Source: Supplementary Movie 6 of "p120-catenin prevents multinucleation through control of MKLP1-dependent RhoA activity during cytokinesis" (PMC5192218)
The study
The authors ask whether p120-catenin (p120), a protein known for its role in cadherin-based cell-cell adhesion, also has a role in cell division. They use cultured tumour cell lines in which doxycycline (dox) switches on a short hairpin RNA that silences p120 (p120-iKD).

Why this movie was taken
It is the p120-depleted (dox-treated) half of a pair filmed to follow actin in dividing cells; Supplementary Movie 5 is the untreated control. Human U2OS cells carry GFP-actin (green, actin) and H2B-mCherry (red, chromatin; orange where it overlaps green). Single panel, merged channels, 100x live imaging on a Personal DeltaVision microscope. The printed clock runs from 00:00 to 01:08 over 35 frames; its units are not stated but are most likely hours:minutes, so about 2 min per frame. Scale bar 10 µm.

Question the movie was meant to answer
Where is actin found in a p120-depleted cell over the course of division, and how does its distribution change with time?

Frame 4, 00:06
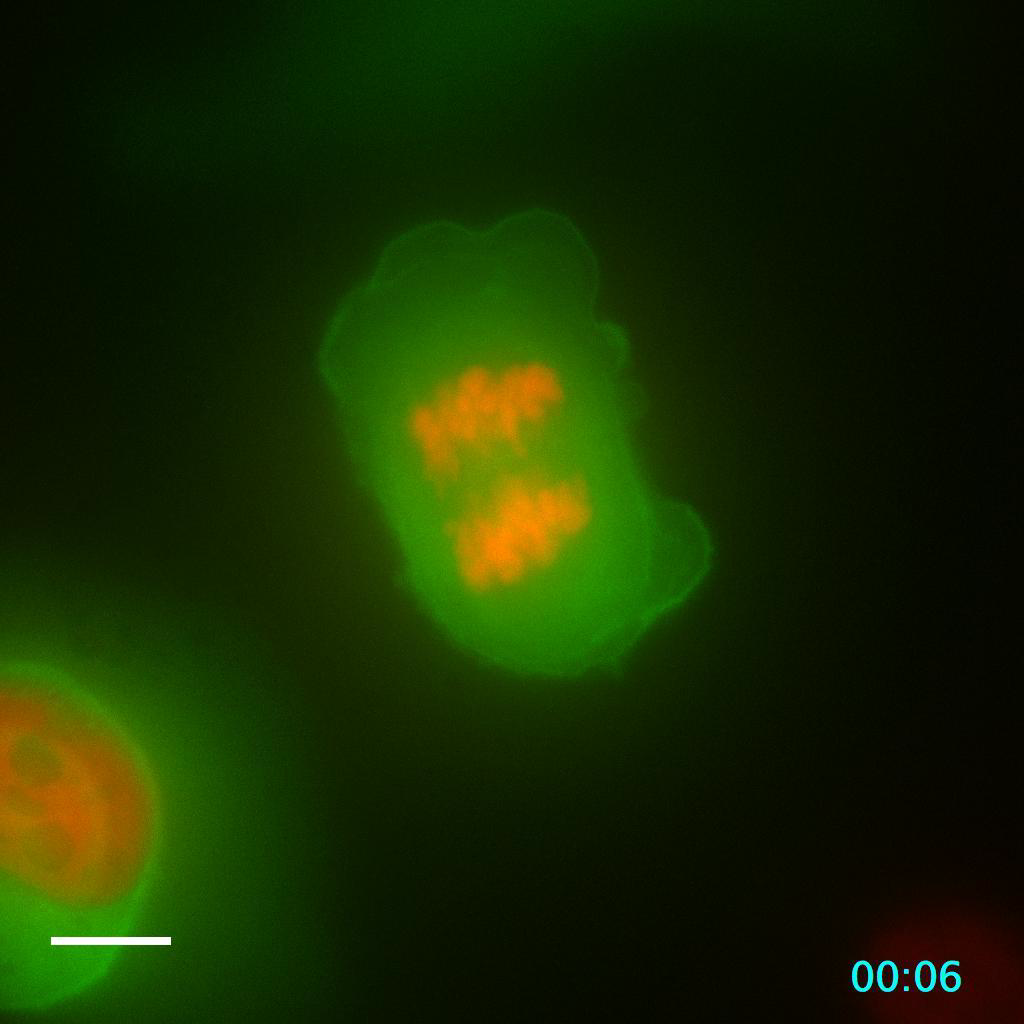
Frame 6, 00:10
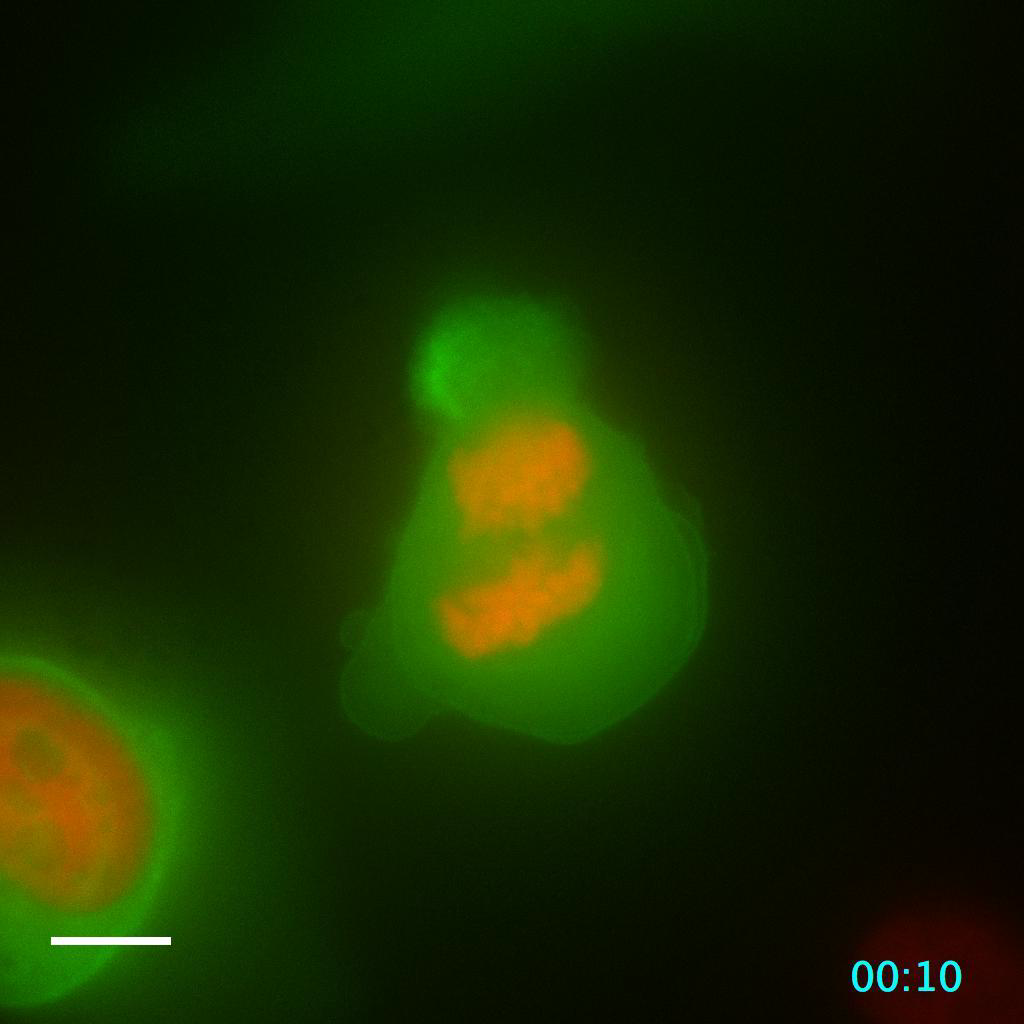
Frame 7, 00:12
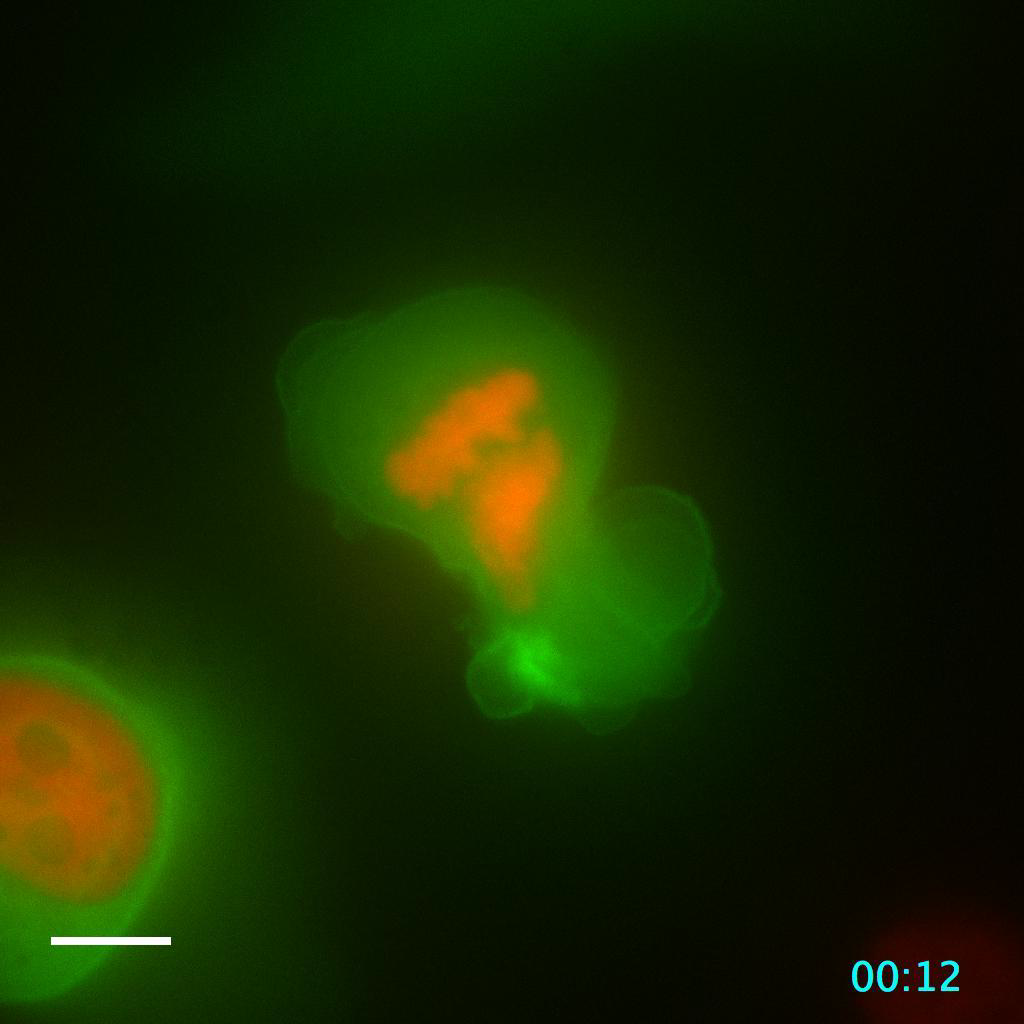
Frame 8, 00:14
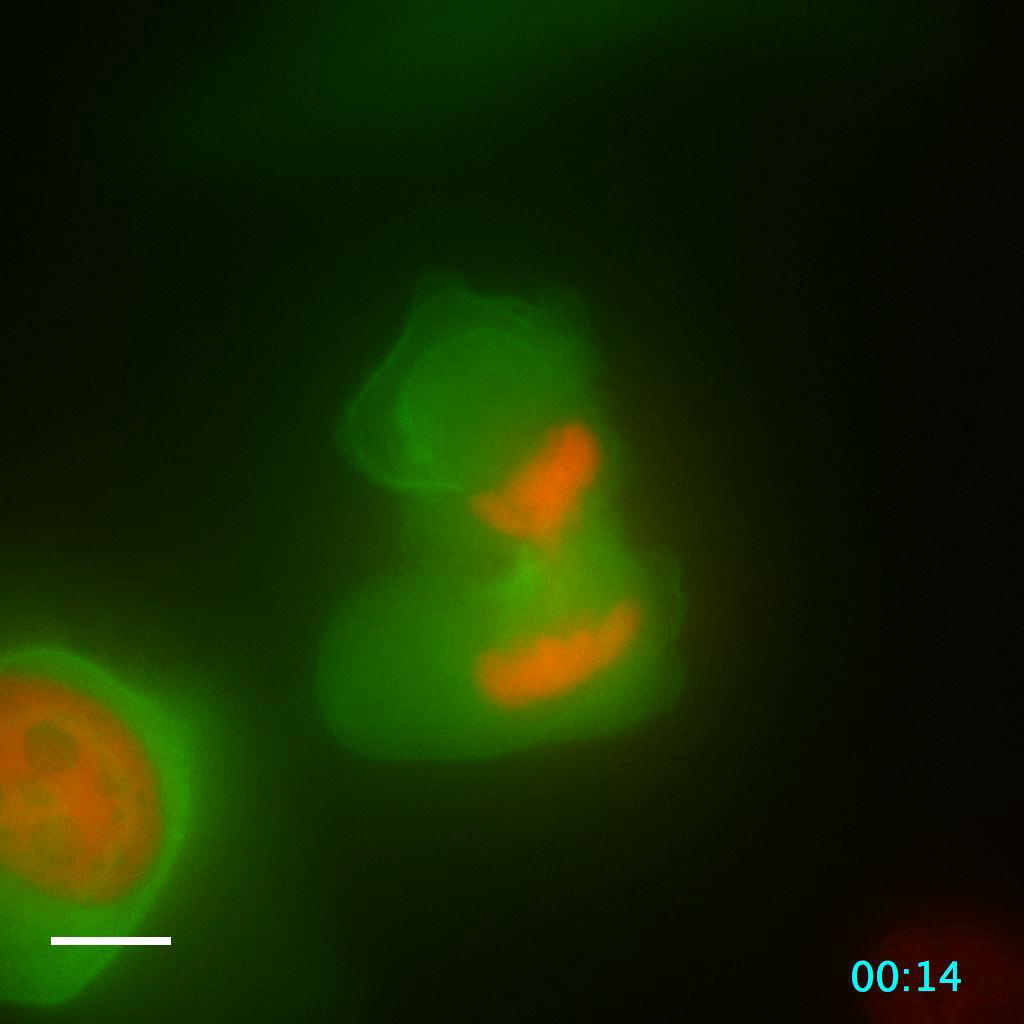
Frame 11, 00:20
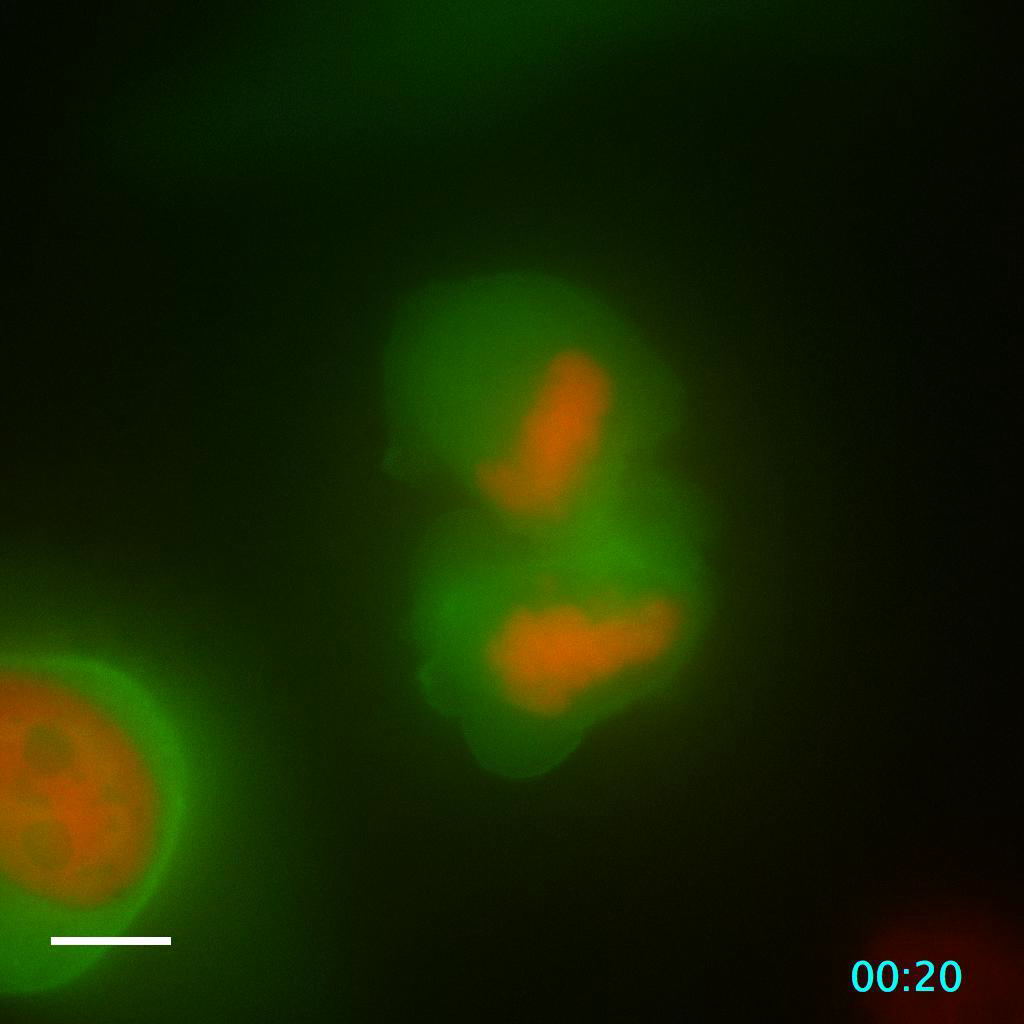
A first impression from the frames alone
After anaphase onset the two poles contract in alternation, and cytoplasm and both chromosome sets are carried back and forth. Seen: one end is small with folded actin at frame 5. The opposite end is a small lobe with a dense one-sided actin patch at frame 6, the first end is dense and contracted at frame 7, and the opposite lobe is small again at frame 8. Both chromosome sets lie in the swollen end at frames 6 and 7, so the spindle moves with the cytoplasm. Each dense patch is gone one frame (about 2 min) later. Known: polar oscillations follow loss of anillin or unbalanced polar contractility. Inference: p120 loss may leave contractility poorly confined to the equator, making a two-pole pressure oscillator. One cell, sampled about once per half cycle, so the period could be aliased.

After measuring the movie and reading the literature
Cell ends squeeze in turn, shuttling chromosomes
In one dividing cell depleted of p120-catenin, bright actin flared at one end and then the other over a few minutes while the cell contents and both chromosome sets were pushed back and forth; the authors already show the alternating actin in a supplementary figure.

What cannot be settled comes first. These files hold no myosin or RhoA signal in this cell, no rescue and no 3D data, so cause and mechanism are untested. The claim covers one cell and three reversals.

Shortly after anaphase begins, this p120-depleted cell squeezes one end and then the other. At frame 5 the lower end is folded and actin-bright. At frame 6 the upper end is a small bright lobe above a swollen body. At frame 7 a brighter patch marks the lower end and the upper end is swollen. At frame 8 the upper end is small again, without a comparable patch. Patch and small end thus coincide in two of four frames.

The contents move too. The green share above a fixed line goes 0.57, 0.37, 0.49, 0.34 from frames 5 to 8, while total green varies by about 5%. The chromosome midpoint swings about 7, 6 and 9 µm, and both sets lie in the swollen part at frames 6 and 7. The neighbour moves less than half a pixel.

Several measurements weaken the case. A fixed line also jumps in the control when that cell elongates and shifts as a whole, so this measure is not specific by itself. A line moving with the spindle shows smaller changes in the treated cell. At frame 7 the chromosome sets lie unusually close and total green dips, suggesting some tilt. After frame 8 the asymmetry decays slowly without another cycle.

No other treated movie repeats the full pattern (0 of 2). Movie 2 crowds both chromosome sets into one lobe once, and Movie 4 moves active RhoA from the left and middle to the right end once. None of three controls shows alternation, one of them only sparsely viewed.

The best explanation is misplaced contraction at alternating ends across a weak waist. A coupled two-pole oscillator is not established; irregular contractions sampled every two minutes would look alike.

The core is already in print. The source reports 'rapid oscillations of F-actin accumulation at sites other than the cleavage furrow', and Supplementary Fig. 3D shows these same four frames with arrowheads on lower, upper and lower ends. Its labels are four units apart where the movie clock gives two. The nearest outside paper opened, PMC5230765, reports furrow oscillation and binucleation after anillin disruption. What remains is the size of the chromosome swing in one cell.

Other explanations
1. Tilt or roll in z alone. For: sets only 79 px apart and total green down 5% at frame 7; in-plane rotation. Against: green is shared out differently with a nearly constant total, and at frame 6 the constriction lies above both sets. About 10% as sole cause; a contribution is likely. Not decidable without 3D.
2. Irregular, uncoupled contractions or blebs at the two ends. For: three reversals only, frames 5 and 8 mismatch, Movie 2 is irregular. Against: the whole cytoplasm and spindle move. About 55% as the underlying dynamics; compatible with the observation.
3. Stage drift or splicing. Against: neighbour shift 0.4 px or less, regular clock. Under 1%.
4. Patches are folded, thicker cortex rather than new F-actin. For: GFP-actin reports total actin and the ends are crumpled. About 35% as the main source of brightness; untested.
5. Phototoxicity or GFP-actin expression. Against: the brighter GFP-actin control is quiet, and Movie 2 deforms without GFP-actin. About 5%; one control cell only.

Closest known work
PMC5192218 (source; passages, Figs 3, 4 and Supplementary Fig. 3 opened): the same cell and frames, alternating actin displayed; chromosome and cytoplasm transport not described in what I read.
PMC5230765 (passages opened), nearest outside paper: non-phosphorylatable anillin in HeLa gives oscillating furrows, eccentric furrows and binucleation; different protein, no pole-to-pole actin in the passages read.
PMC8065111 (passages opened): unequal pressure between cell halves destabilises the furrow; about DIAPH1 and polar actin, not p120.
PMC6784142 (passages opened): review of excitable Rho-actin waves at cytokinesis onset.
PMC8490981 (abstract only): actin clearance from poles.
From memory, not opened: polar contractility, anillin and MP-GAP studies with shape oscillation; a lead only. Left as new: only the size of the chromosome swings (6-9 µm) in one cell.

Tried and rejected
A line at the midpoint between chromosome sets gave a weaker swing because it travels with the spindle; both measures are reported. Cell area alone did not show exchange. Automatic chromosome tracking in Movie 2 merged sets and met the neighbour nucleus. RhoA hot-area thirds in Movie 4 depend on a moving long axis. In the control, a fixed line also gave a jump (0.48, 0.61, 0.69, 0.60 for frames 2-5), because the cell elongated and shifted as a whole; the spindle-based line (0.52, 0.51, 0.48 for frames 3-5) showed no exchange. So the fixed-line share alone is not specific, and the treated-cell claim rests on it together with visible lobe shape and patches. No period was fitted.

